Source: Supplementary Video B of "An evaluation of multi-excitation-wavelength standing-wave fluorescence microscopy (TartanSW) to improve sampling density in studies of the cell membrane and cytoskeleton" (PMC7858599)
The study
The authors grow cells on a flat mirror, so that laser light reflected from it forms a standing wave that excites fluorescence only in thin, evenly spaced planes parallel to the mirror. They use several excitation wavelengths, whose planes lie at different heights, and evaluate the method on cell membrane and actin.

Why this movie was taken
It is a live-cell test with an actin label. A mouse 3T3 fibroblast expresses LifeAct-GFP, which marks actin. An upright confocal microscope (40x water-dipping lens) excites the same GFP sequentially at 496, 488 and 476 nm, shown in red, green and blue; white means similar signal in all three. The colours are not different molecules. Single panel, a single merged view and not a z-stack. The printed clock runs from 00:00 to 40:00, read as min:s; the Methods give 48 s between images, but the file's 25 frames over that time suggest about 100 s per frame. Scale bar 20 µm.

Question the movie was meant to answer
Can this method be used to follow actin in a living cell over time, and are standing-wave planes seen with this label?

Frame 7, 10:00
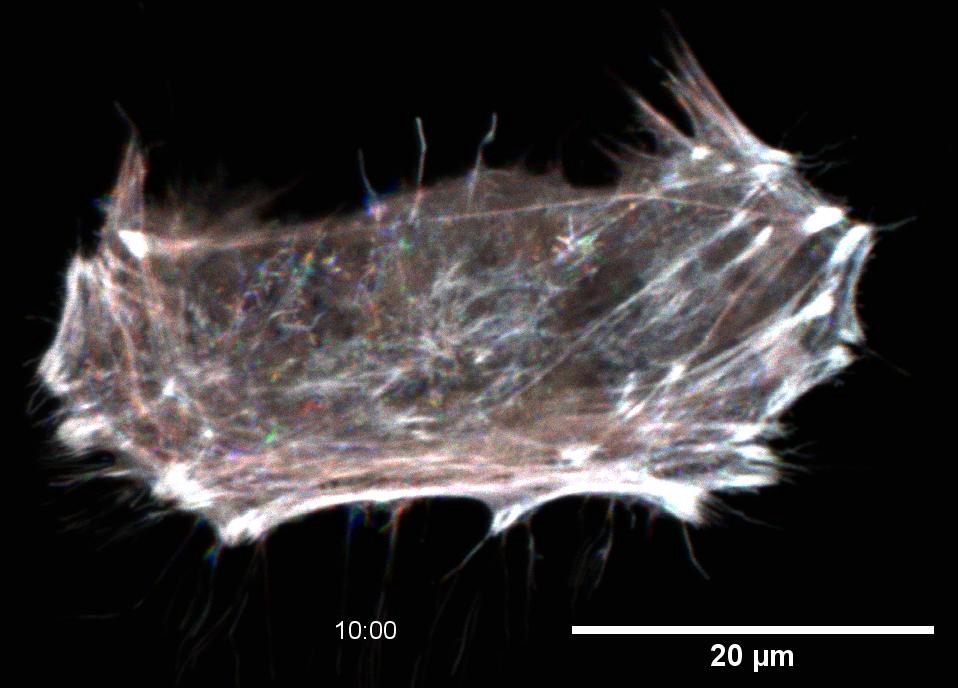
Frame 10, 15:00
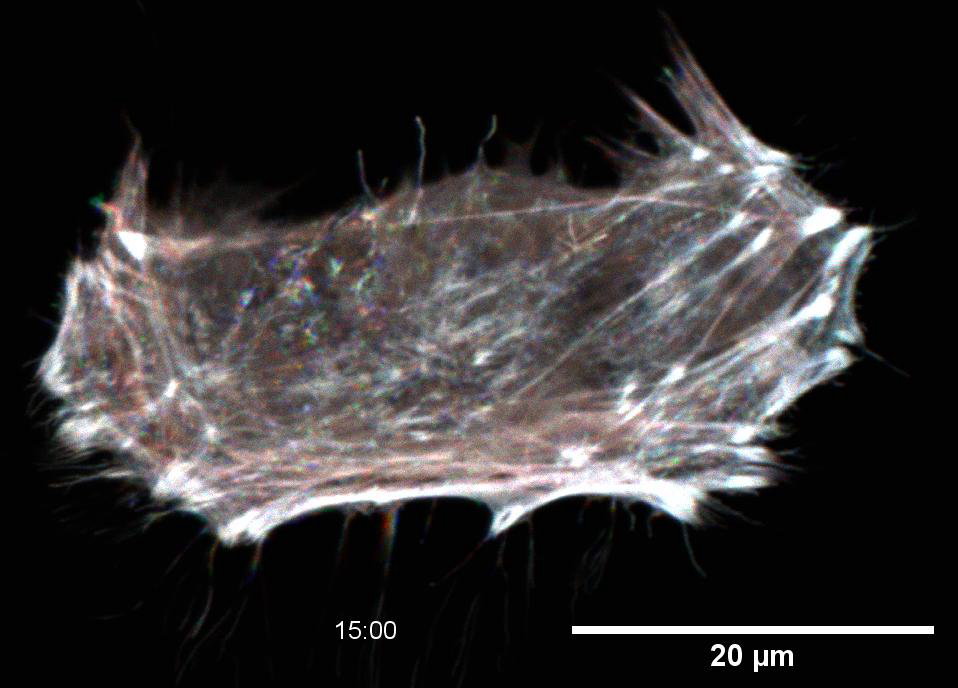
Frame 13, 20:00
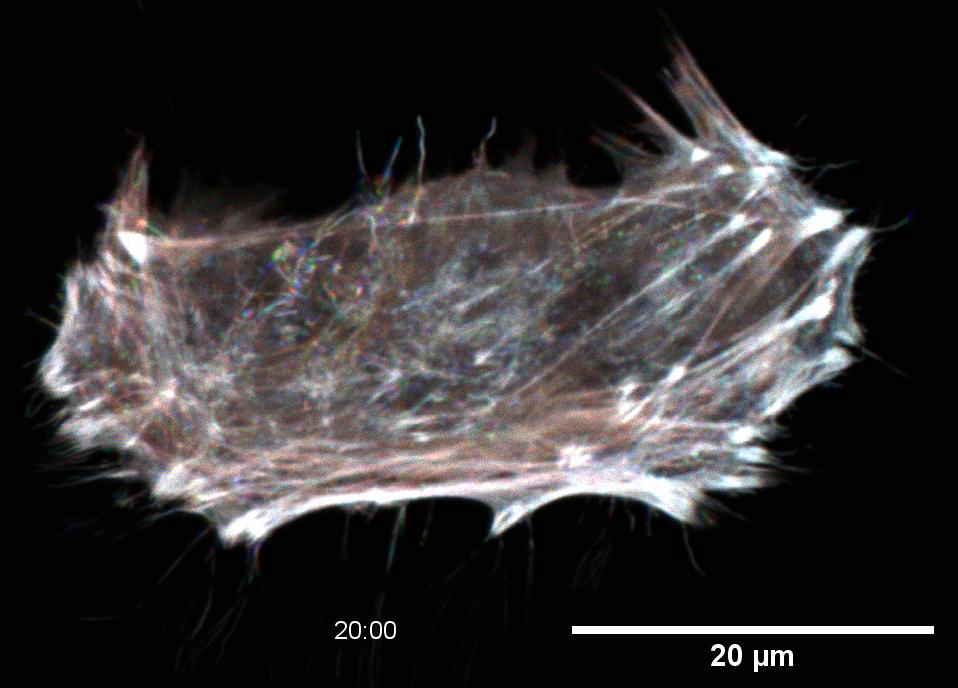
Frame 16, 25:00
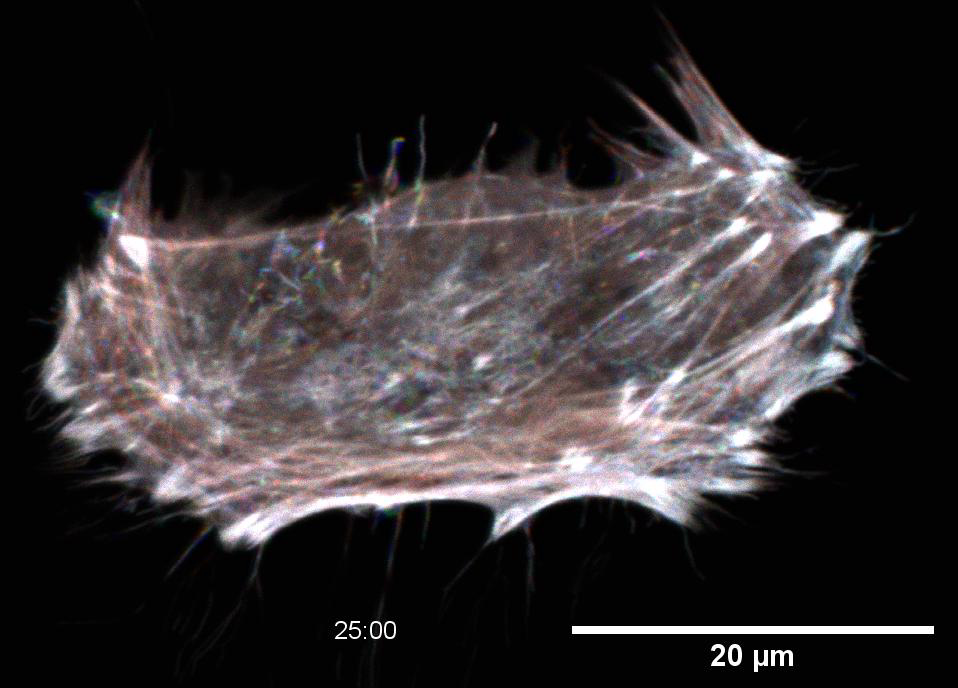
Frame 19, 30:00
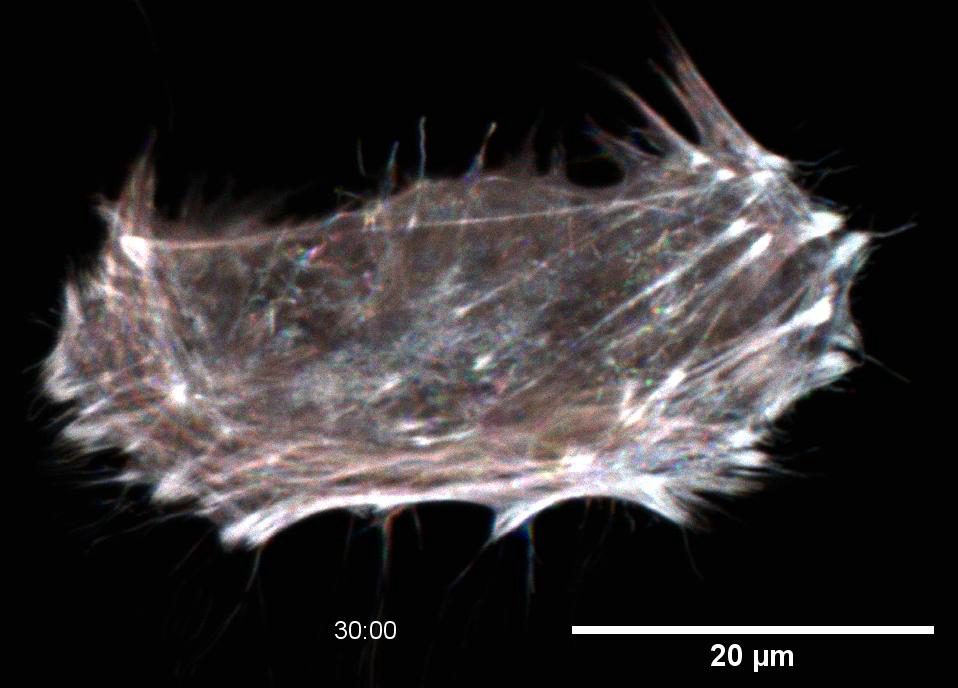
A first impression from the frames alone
Mobile actin specks repeatedly line up along the same oblique track. Seen in frames: individual specks rarely keep their shape between frames. Yet straight or beaded rows reappear along much the same oblique line, running from the edge of the central mesh toward the thin bundle and lamella margin (clearest around frames 5-7, 17-19 and 23). Between these times the line breaks into rods and specks. The notes treat the specks as independently swaying microvilli, which does not predict a remembered line. Inference: a persistent membrane fold, a dim underlying cable or the flank of a raised organelle could organise where protrusions root, so the base pattern outlives each protrusion. Alternatively, one long flexible process lies along this line and appears broken when it moves between excitations.

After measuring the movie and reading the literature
A still actin line lies beneath flickering specks
In one fibroblast, the oblique line along which flickering actin specks seem to line up is a thin actin-positive line that hardly moves in 40 minutes; specks are somewhat commoner on it during part of the movie, but whether it organises them is untested.

In a fibroblast, restless actin specks can overlie long, slow actin bundles. In this one cell, the reported "remembered line" belongs largely to the slow component.

What could not be tested comes first. The movie is a single plane, so neither the line nor the specks can be placed in height, and without a membrane label a bundle cannot be told from a fold. That the specks are surface protrusions is assumed.

The repeated line is real. Chosen from other parts of the movie, it still ranks above the 90th percentile of all lines in 20 of 25 frames and never below the 86th, and it beats block shuffling. The three colours are recorded one after another, so a still object is bright in all three. In the lowest channel, at one fixed position, the line exceeds both sides in 25 of 25 frames, more regularly than any of 300 random lines. In mean intensity the count is 19 of 25. Its peak wanders less than 0.3 um, and it is about 0.33 um wide. A waving process is unlikely; a standing-wave fringe is unlikely but not excluded, since two controls of that test were too noisy.

Against the first reader, the line does not return at the named frames: contrast is 0.144 there and 0.201 elsewhere. Only the lower 4 um is steady; the upper part rearranges around frame 13.

Do specks prefer the line? Evidence is mixed. Colour change in raw counts is higher on it than on the speck-rich side in 16 of 23 frames (p = 0.019), and no parallel position in the wedge is higher. The excess (1.28) is above that at static ridges elsewhere (1.05-1.08), so brightness alone does not explain it. But outside frames 6-13 the excess over the whole segment is seen in only 9 of 16 frames, the lower segment gives 12 of 23, and a ratio measure gives none (10 of 23). The line is not shown to be a border of the speck field: 8 of 15 estimates fall near it, as chance would give.

Inference: a dim, persistent actin bundle with specks on or over it. "Dim underlying cable" is the best of the reader's suggestions; that it organises specks is possible (0.25) and its cause untested. The paper does not describe it, and the other movie has no actin label. Moving dorsal actin cables in Lifeact 3T3 cells are known. Membrane dye plus LifeAct at one-second intervals, with z-stacks, in several cells would decide.

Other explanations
1. In addition, the line organises where specks arise. For: colour excess on the line 16/23, 0 of 21 parallel positions higher, larger than static-ridge controls; strict specks 15 of 23 frames. Against: 9/16 outside frames 6-13, 12/23 in the lower segment, no excess in the ratio measure (10/23). Cause untested. Likelihood 0.25 (compatible with the best explanation).
2. One long flexible process broken by motion between excitations. Against: 25/25 in the lowest channel, red-blue offset 0.18 px, sd 0.6. May hold for rods in the upper part. Likelihood 0.06.
3. Standing-wave fringe on a slope. For: a fainter near-parallel line 22-30 px away; near the mirror the three fringe sets nearly coincide. Against: no red-blue offset, narrow (6 px) for a 27-px spacing; the L2 and thin-bundle controls of this test were too noisy (sd about 2 px). Likelihood 0.07.
4. Chance alignment. Against: checks. Likelihood 0.03.
5. Registration or channel artefact. Against: channel shifts at most about 0.4 px outside frame 15; static ridges elsewhere show little colour excess. Likelihood 0.04.

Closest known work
Nearest opened: PMC8043254 (passages): 3T3 fibroblasts, Lifeact-mCherry, dorsal actin cables over the nucleus moving with retrograde flow. Same: cell line, thin cables. Differs: its cables move; this line is nearly still, and its height is unknown; specks along cables are not treated in the passages read. PMC3718327 (passages): review of stress-fibre subtypes; filopodial actin reused in lamellar bundles; no dorsal specks in the passages read. PMC7858599 (source, opened): colour from motion between excitations. Not opened, snippets only: PMC1274305 (Eps8, filopodia-like structures and actin cables), PMC5708734 (cortical actin clusters). Left as new: at most a burst-limited speck excess on one still line in one cell.

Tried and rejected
Border claim of my first draft: withdrawn (8/15 block-segments near the line, chance 42%, p = 0.31; middle segment 4/5, p = 0.12). Claim that brightness alone explains colour on the line: withdrawn (control ridges 1.05-1.08 against 1.28). Per-frame peak alignment replaced by a fixed position. Variance projection: no clean single ridge. Fringe test controls too noisy. Raw colour line beat block shuffles at p = 0.01 at 65 deg, but colour lines in two other boxes did too at p = 0.005, so it is not specific. Ten searches found no matching paper.

